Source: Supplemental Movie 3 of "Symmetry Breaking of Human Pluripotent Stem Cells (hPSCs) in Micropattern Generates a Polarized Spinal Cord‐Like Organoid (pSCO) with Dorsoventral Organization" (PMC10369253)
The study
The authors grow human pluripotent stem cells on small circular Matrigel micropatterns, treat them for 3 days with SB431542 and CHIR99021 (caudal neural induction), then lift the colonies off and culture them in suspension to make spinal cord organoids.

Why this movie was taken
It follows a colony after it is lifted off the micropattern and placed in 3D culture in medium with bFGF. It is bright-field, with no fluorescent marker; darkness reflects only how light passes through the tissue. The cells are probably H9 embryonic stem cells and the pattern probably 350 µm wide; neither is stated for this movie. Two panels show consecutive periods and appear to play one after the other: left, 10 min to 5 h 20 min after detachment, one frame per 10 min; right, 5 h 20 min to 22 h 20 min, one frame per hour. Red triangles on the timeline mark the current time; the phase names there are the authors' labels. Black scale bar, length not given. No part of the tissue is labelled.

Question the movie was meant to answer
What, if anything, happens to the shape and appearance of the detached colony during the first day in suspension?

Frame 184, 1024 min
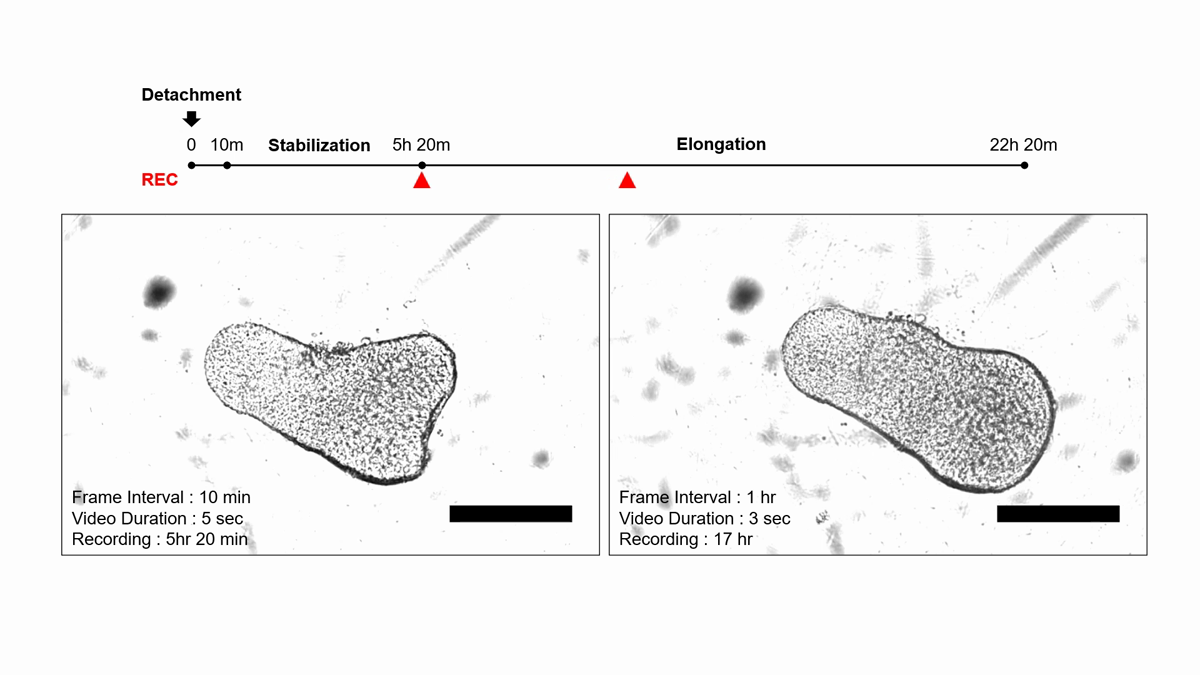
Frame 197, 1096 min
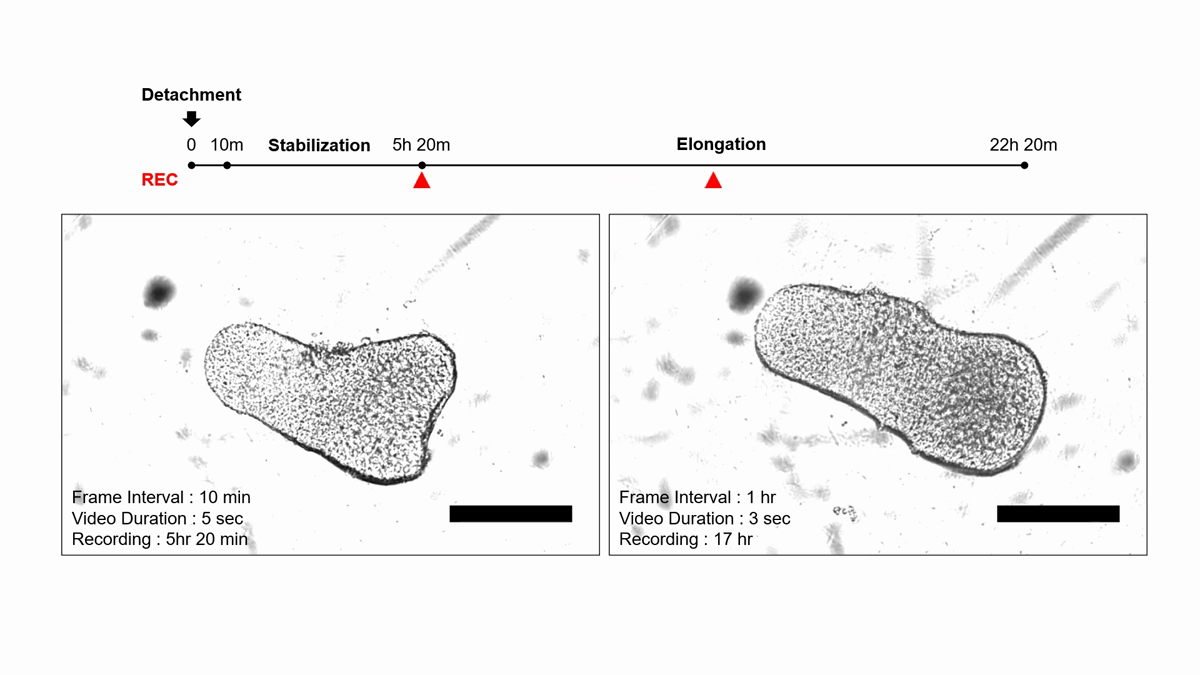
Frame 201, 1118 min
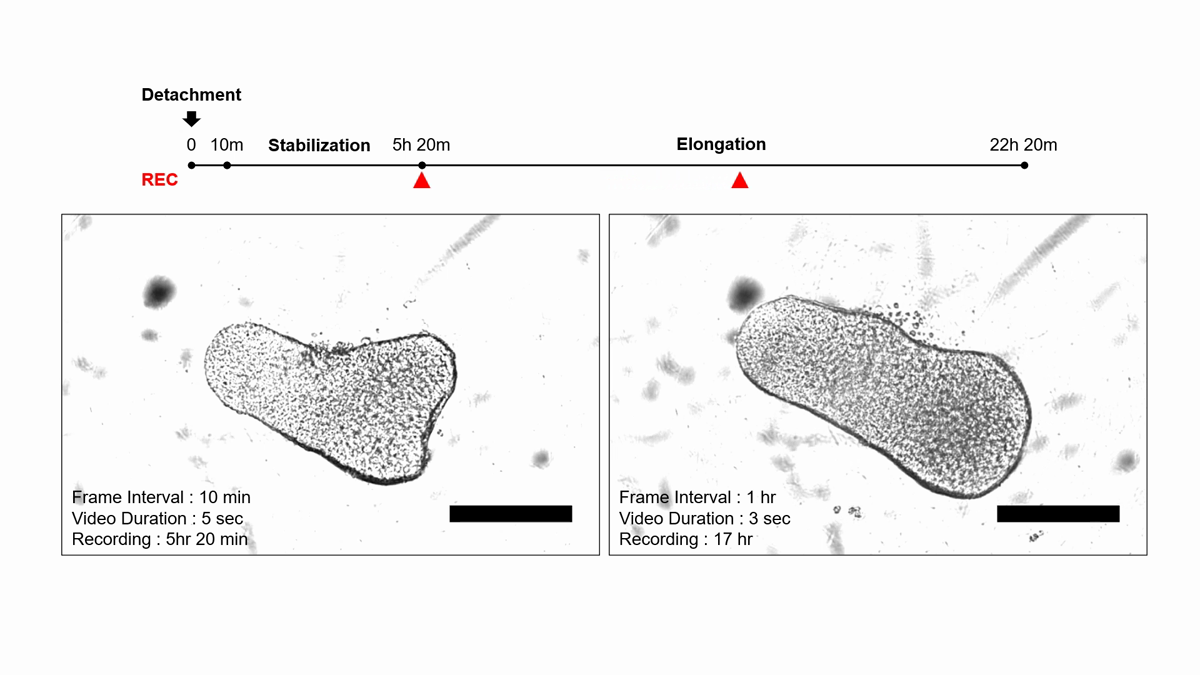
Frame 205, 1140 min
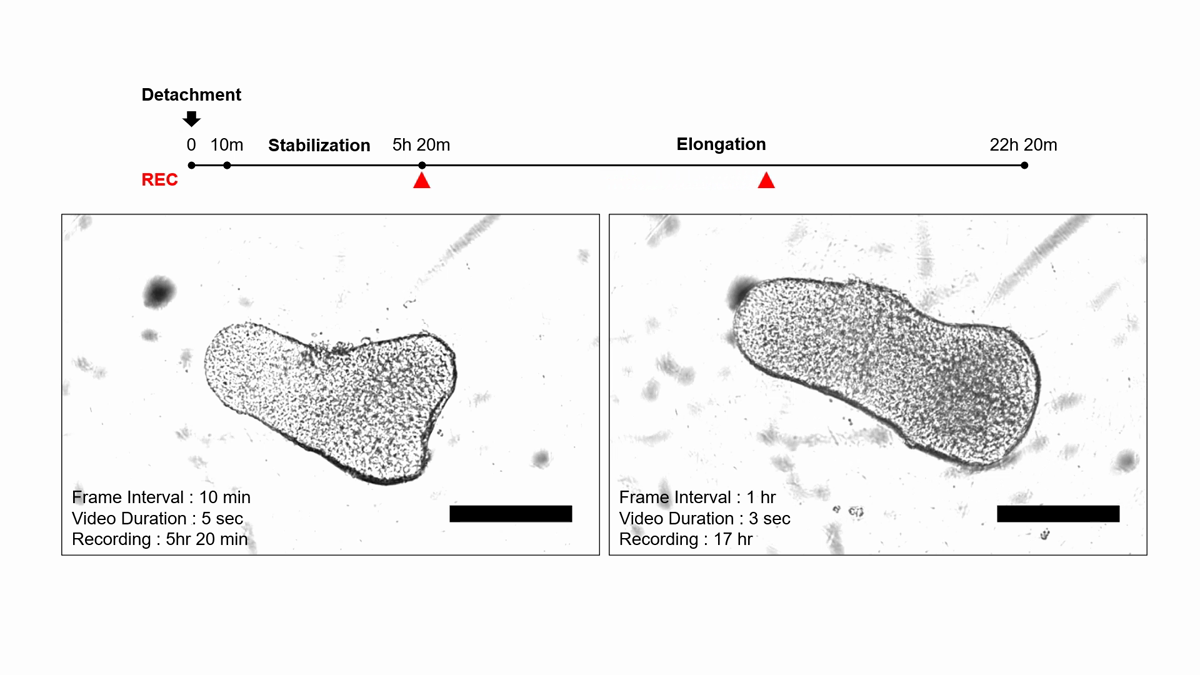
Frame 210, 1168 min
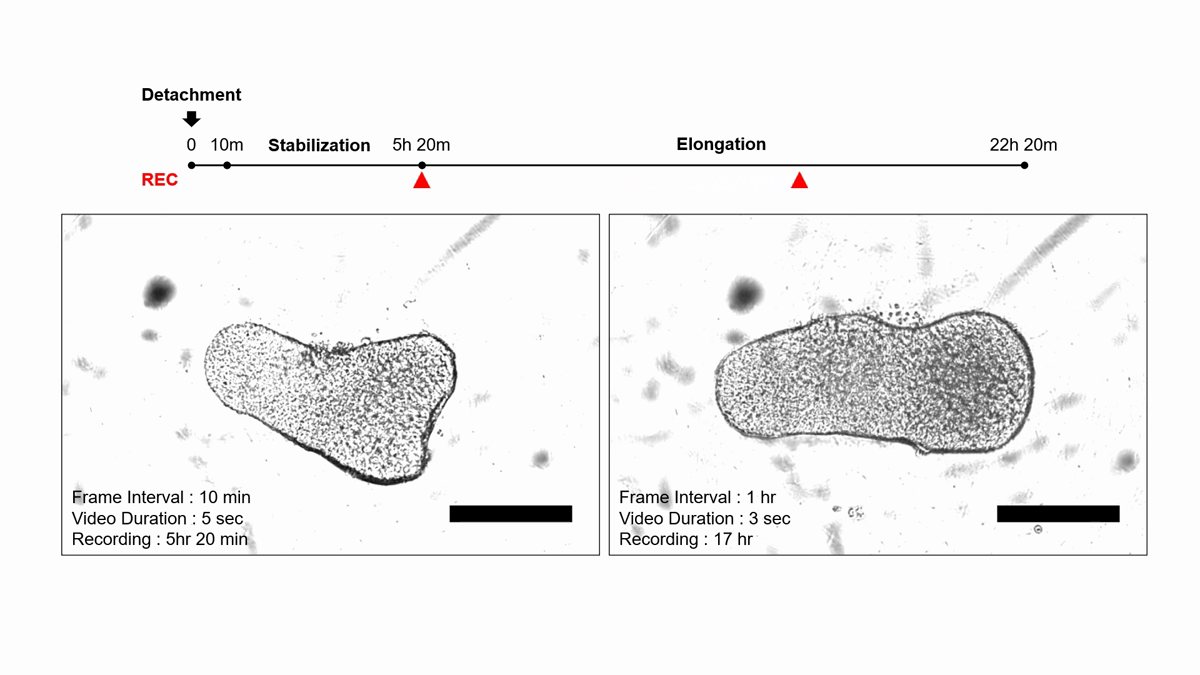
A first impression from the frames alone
Notch, opposite kink and edge of the dark head lie at about the same axial level, suggesting a transverse tissue boundary. Seen: as the colony lengthens, the head darkens into a distinct dense zone. Its edge lies close to the notch, and while the opposite kink is present it sits at roughly the same level. The two-lobed outline sharpens although the corners of the head round off. Established: one tissue with uniform surface tension should lose such a groove, whereas two adhering cell populations with different cohesion or cortical tension can keep a groove where they meet. Inference: the colony may be separating into two mechanically distinct domains, perhaps the former base and the outgrowth, with the waist as their border. The earlier notes treated notch, kink and darkness separately. The kink later eases, which weakens the idea of a full ring-shaped groove.

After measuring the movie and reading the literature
Waist sits where base meets outgrowth
In one lifted-off stem-cell colony, the waist stays about where the old flat base joined the outgrowth while the colony lengthens and the base end darkens, but the dark edge matches the waist only loosely, and the two-part peanut shape is already described by the authors.

The claim of a mechanical tissue border has no test behind it here: no adhesion, tension or myosin data after detachment, no depth, and one colony. What follows is shape and shade only.

A lifted colony has two pieces: the flat disc that touched the substrate and the lobe that sprouted from it. At 10 min the right end is a broad folded disc and the left a smooth lobe, matching the authors' Bd and Ad parts and the on-pattern stalk in Movie 1. The 'head' is therefore, by inference, the former base.

The right panel ends at frame 227; the rest is a freeze. Over 18 traced images the deepest notch lies 124-142 px from the base end in 17, while length rises from 257 to 349 px, with the gain beyond the notch. Curvature puts the notch elsewhere in 4 of 18. The opposite kink lies at 120-149 px in 12 of 12 images from frame 179, but as a small step in a broader hollow, and it fades. The dark edge settles at 103-116 px in 8 of 9 images from frame 192. Its mean distance from the notch is 19 px, against 36 px earlier and about 27 px for a random edge in the search window. The three-way match is thus late, loose and only slightly better than chance.

The plain reading is an inherited neck plus a disc rounding into a thick ball. Darkness follows width in all 18 images (r 0.76-0.98). Darkness per width, head over body, rises from 0.94 to 1.26 in the right panel, which width does not explain; yet it was already 1.28 in the left panel about an hour before the first value, so contrast or focus matters. The best point for the first reader is that the notch shallows to 7 px and returns to 20 px. Body widening and rolling (frames 205-210) could do this.

Elsewhere, a waist is visible in 3 of 5 movies opened. One bFGFD1 colony has ZO1 running through its neck; one shows T graded at the Bd end.

The paper states the two parts, the peanut shape, the opacity difference and the Bd reorganisation. It calls Ad dense and Bd brighter, whereas here the base-like end is darker at 22 h, in one colony. I did not view Figs 3, 4, 7 or the supplement pages as images. Gastruloid simulations found differential adhesion alone insufficient for elongated shapes. The finding is partly real and mostly already described.

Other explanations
1. Two mechanically distinct tissues keep a groove (first reader), about 12% as main cause. Untested. For: groove deepens again; T/SOX2 domains (Fig 1C, 2C) and ZO1 loss with Slug at colony edges (Fig 1E). Against: dark edge is offset and only slightly closer to the notch than chance; the kink fades; T looks graded in one image; ZO1 mean stays 84-106 through the neck in the one Movie 4 bFGFD1 colony.
2. Roll or tilt reveals a fixed asymmetric groove, about 30% as contributor. For: the axis turns sharply between frames 205 and 210, where the kink step peaks. Against: deepening begins by frames 184-192.
3. Display or focus effects on the darkness, about 20% as contributor (raised, because the head/body ratio is 1.28 in the left panel and 0.94 in the right panel about 1 h later). A static debris spot changes from 157 to 113, though the tissue tip passes over it. Against: background median constant at 253, and the within-panel trend.
4. Loose cells marking or distorting the notch, about 10%: they gather there and disturb the trace at frame 214, but do not explain the opposite kink.

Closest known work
PMC10369253 (source, opened): nearest. Same system; reports peanut shape, Ad/Bd parts, opacity difference and T in Bd. Left as new: only the loose registration of notch, kink and dark edge, the fixed notch position, and the reversed day-1 darkness, in one colony. PMC10866519 (opened, passages): gastruloid elongation; simulated differential adhesion alone is insufficient, crawling convergent extension with differential adhesion fits; different tissue, no inherited stalk. Not opened, openings only: PMC9033300 (gastruloid domains after loss of E-cadherin contacts), PMC5702072 (T at one end of elongating gastruloids), PMC7387529 (spheroid fusion beyond the liquid-drop model). Searches 27, 28, 35, 36, 38 found no report of this exact registration.

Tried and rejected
First texture and halo masks caught debris and the scale bar; replaced by rim tracing. The whole-length steepest-edge search picked the pale tip in frames 184, 188, 214 and 218, so the search was limited to 85-190 px; this favours an edge near the notch, and a random edge in that window would lie about 27 px away, against the 19 px found late and 36 px found early. Maximum curvature near the ends discarded as end effects; curvature within 85-220 px kept and reported, including its 4 of 18 disagreements. Volume of revolution (body 0.69M to 1.92M px3) assumes round sections and no tilt, so it is not used as growth. No micrometre values, because the bar length is unstated.

